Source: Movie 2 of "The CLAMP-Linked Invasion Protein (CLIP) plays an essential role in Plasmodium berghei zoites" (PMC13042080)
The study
The authors use a rapamycin-inducible DiCre recombinase to delete the clip gene, which encodes the CLAMP-Linked Invasion Protein, and test what the protein does in blood-stage merozoites and in sporozoites, the stage passed from mosquito to mammal.

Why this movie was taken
It is part of a motility assay on sporozoites dissected from mosquito salivary glands. This is the rapamycin-exposed clip cKO sample (clip deletion induced before transmission to mosquitoes); Movie 1 is the untreated control. The parasite line carries a GFP cassette, so the green signal is presumably GFP in the parasites. Sporozoites were spun onto a chamber slide in medium with serum and filmed at 37°C, starting after 3 min of activation. Single panel; each frame is a maximum projection of 9 planes 1.5 µm apart (spinning disk, 40x water objective). One frame per second for 3 min (181 frames), played at 7 frames per second. No clock or scale bar is visible in the first and last frames.

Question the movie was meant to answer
Do sporozoites with clip deletion induced move, and if so, in what way?

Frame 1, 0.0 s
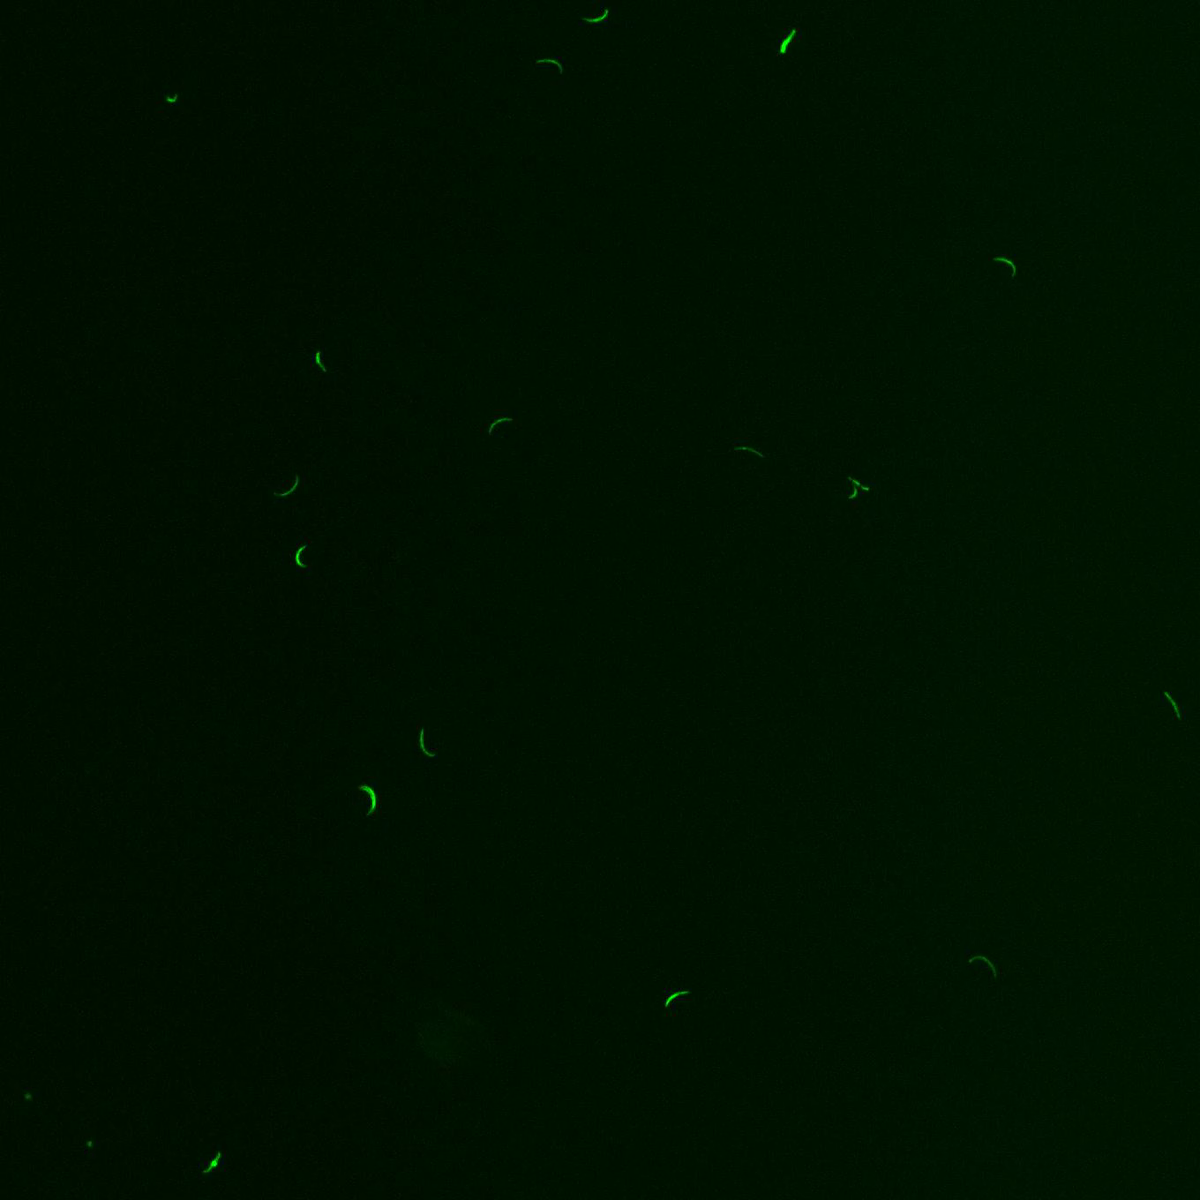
These cells are salivary gland sporozoites of *P. berghei*, the slender stage that must glide through skin and enter liver cells. In wild-type sporozoites, serum albumin and warmth trigger micronemes at the apical tip to secrete adhesins such as TRAP. An actin-myosin motor, held between the plasma membrane and the inner membrane complex, pulls these adhesins rearward, driving the cell forward. Because the cell is curved and chiral, on flat glass it glides in circles at roughly 1–2 µm/s. CLIP is linked to CLAMP, a microneme protein that other work found necessary for sporozoite gliding, so the test is whether parasites induced to lose *clip* can still turn activation into sustained travel.

About sixteen parasites, presumably filled with cytosolic GFP, lie sparsely scattered, mostly as single crescents. Their intact curvature suggests that the pellicle and its microtubules formed normally, so any motility defect need not come from gross misshaping. A few look shortened or straighter, probably tilted cells flattened by the projection, and one branched cluster is probably touching sporozoites. They have already had three minutes to activate, but a single frame cannot separate gliding from resting, attached or floating cells. Nor does GFP here show which individuals lack CLIP.

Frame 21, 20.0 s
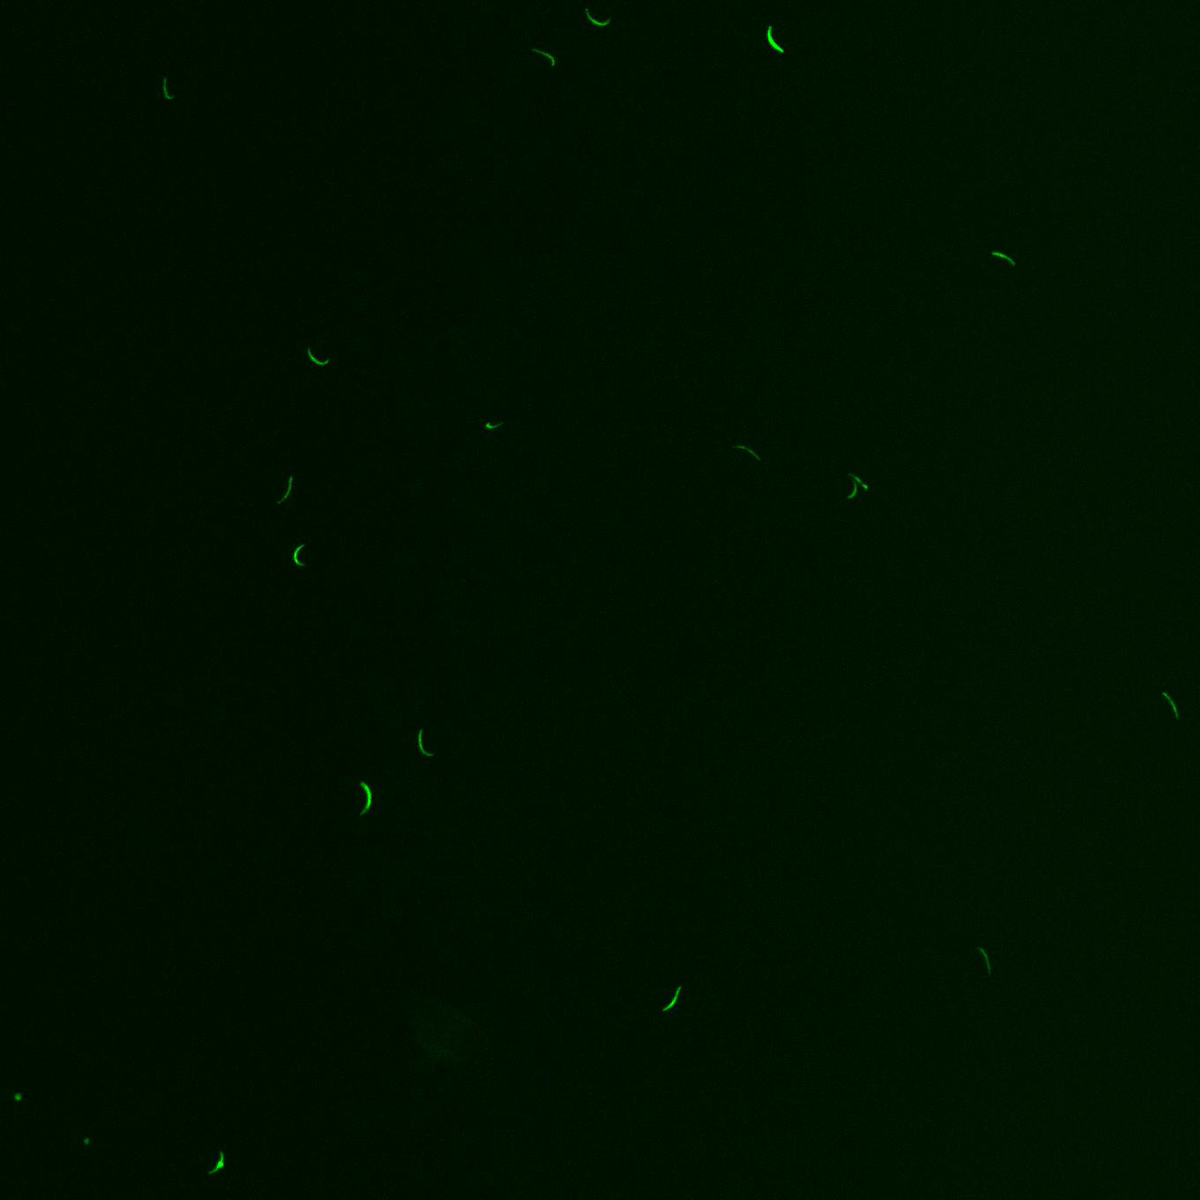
None of these sporozoites glides during this interval. At the usual wild-type speed, 20 s would carry a parasite two to four body lengths around a circle, yet every cell stays within about one body length of where it began.

Many instead tilt, roll or swivel gradually. The bright cell near the top edge swings through upright to lean the other way, one crescent in the centre-left shortens as it tips toward end-on, and another at lower right straightens as it rolls. This supports the earlier reading that short or straight forms are tilted cells. Such aimless turning, with shifts of a few micrometres, is about what Brownian motion would give a loosely held or floating 10 µm cell, though weak waving around one attached end remains possible. A few others barely change and are probably adhered.

The likely failure is in forming adhesions or in coupling them to the motor, but these frames cannot separate the two, and 20 s could also fall within a pause.

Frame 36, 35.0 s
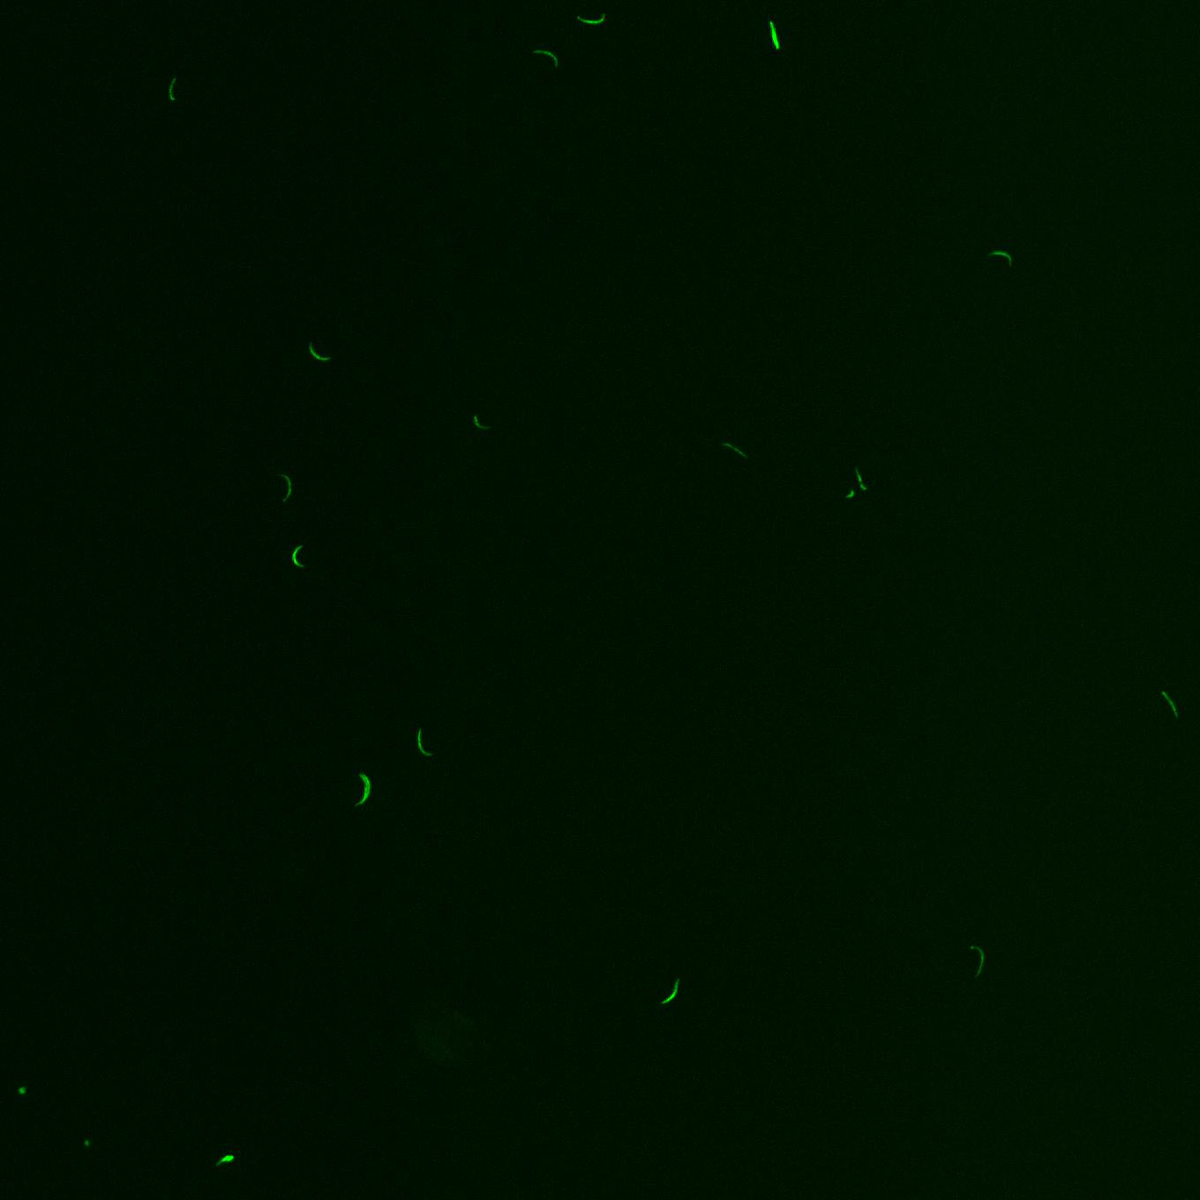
The sporozoites still show no gliding, and 35 s without a sustained track in any cell makes a shared brief pause less likely. At the usual wild-type speed, these 15 s would bring 15–30 µm of travel. Instead, the largest shift is about a third of a body length, in the faint central parasite, which moves without tracing a curve.

The turning continues and looks passive. The faint cell near the lower right opens from nearly straight into a hook, and both of its ends shift. That argues against waving around one fixed end, at least in this parasite. The end-on crescent at centre-left tips back toward side view, and the bright cell at the top edge rolls until it looks straight. Such gradual rotation of a rigid crescent fits Brownian motion. The loose cells' sideways shifts support this, because some go one way and some the other, with little shared movement.

A few parasites, including the tight crescent on the left, barely change and are probably attached. If so, contact with the glass alone does not produce gliding, though the motor's activity cannot be seen here.

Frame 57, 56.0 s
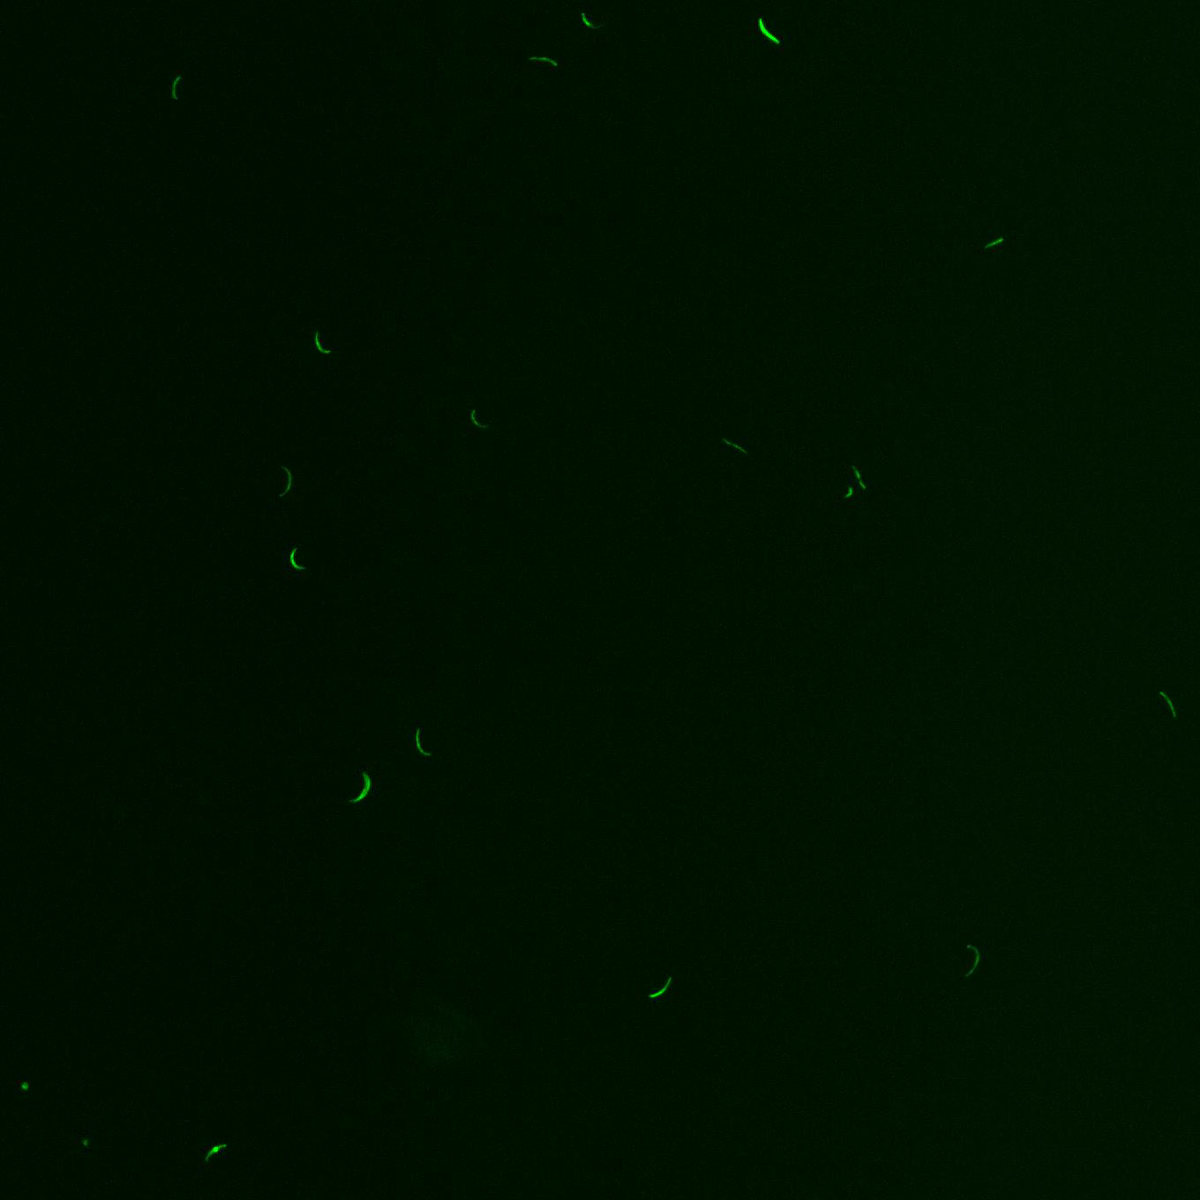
The sporozoites remain unable to glide almost a minute into recording. At wild-type speed these 21 s would carry a cell roughly 20–40 µm, but the most mobile ones shift less than half a body length. A freely diffusing 10 µm cell should wander a few micrometres and turn by tens of degrees in this time, so thermal motion is enough to explain them. The bright parasite at the top edge rolls back from straight to curved, while the crescent at upper right rolls nearly straight.

The bright crescent at lower left rocks to one side, returns by about 46 s, then leans again without advancing. This reversal suggests a loosely held cell, although weak, unproductive motor strokes could look similar. Its dimmer neighbour stays almost fixed, less movement than diffusion should give, so it is probably adhered. In this cell the failure could lie after initial attachment, with adhesions not pulled rearward or not released, but a dead or unactivated parasite stuck to the glass would look the same.

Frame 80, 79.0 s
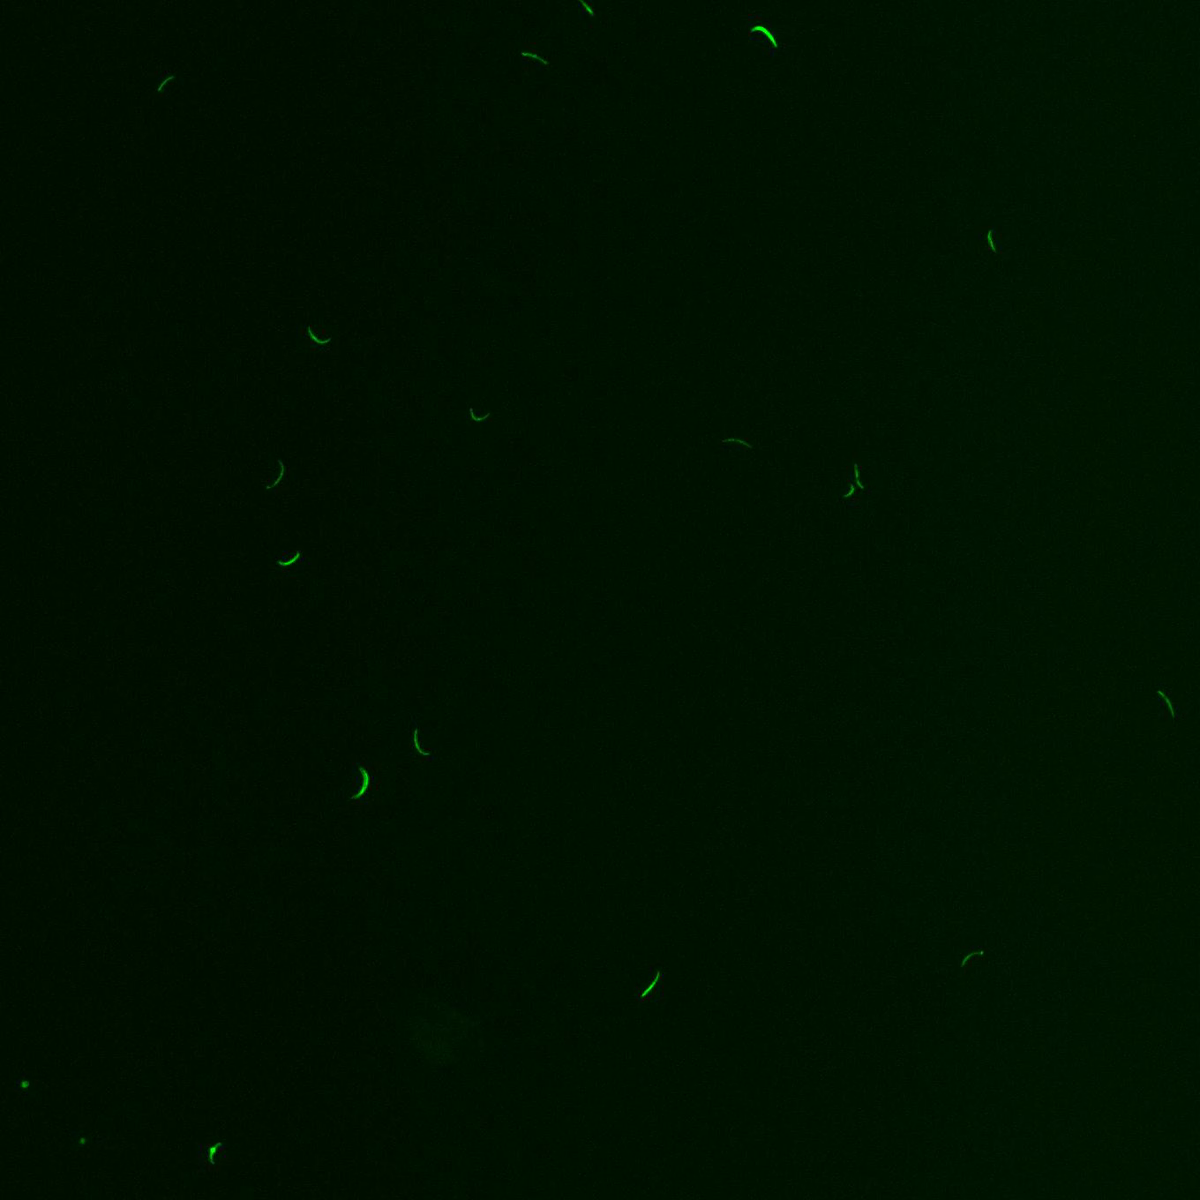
The sporozoites still do not glide, and many are free enough to roll right over. In these 23 s at least three pass through a straight profile and reappear curved the opposite way: the bright cell at the top edge, the faint hook at lower right and the tight crescent on the left. A rigid crescent rolling about its long axis would look like this; bending is a less likely explanation. The tight crescent's middle stays nearly in place as it turns, so it is probably held by a loose contact rather than lying firmly along the glass.

Wild-type gliders lie with one side against the glass, so their circles have a consistent direction. These rolling cells probably lack the lasting adhesions that would hold that side down and give the motor something to pull against. Several loose cells also drift the same way by less than half a body length, which suggests slight flow.

The dim lower-left crescent and the right-edge cell stay almost fixed, probably adhered. The population thus seems split between weakly held and stuck cells, with neither gliding.

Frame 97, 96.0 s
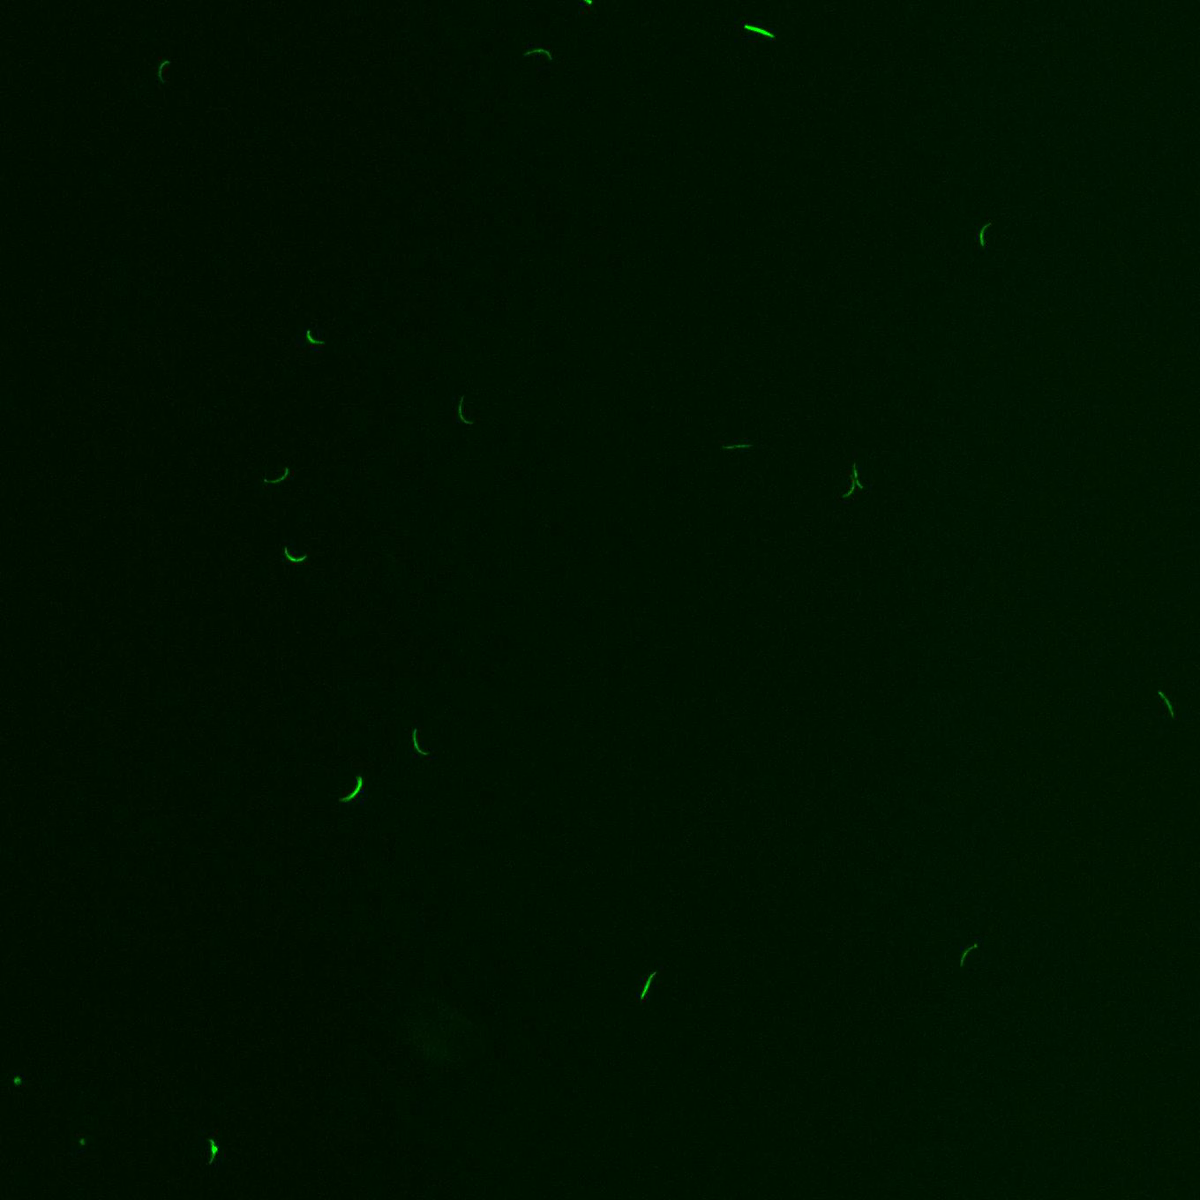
The sporozoites still do not glide, and how they turn argues against a motor driving most of them. The tight crescent on the left swivels roughly 45° but shifts slightly the opposite way from a cell sliding along its own curve. The crescent just above it turns the same way almost in place, while two cells near the top turn the other way. Turns of this size and mixed sense are about what thermal rotation gives a free 10 µm crescent in 17 s. The farthest movers, the top-left and dim centre-left crescents, shift slightly less than half a body length as they tumble. A round, fluorescent body at bottom left, possibly debris or a rounded parasite, wanders about as far as many of the crescents.

The bright lower-left crescent is more ambiguous. It leans and shifts about a quarter of a body length in a direction that matches creeping along its arc. That is several times slower than normal gliding, and it rocked back earlier, so a brief weak stroke or passive movement could explain it.

Its dim neighbour and the right-edge cell remain fixed, strengthening the case that they are adhered but unable to advance.

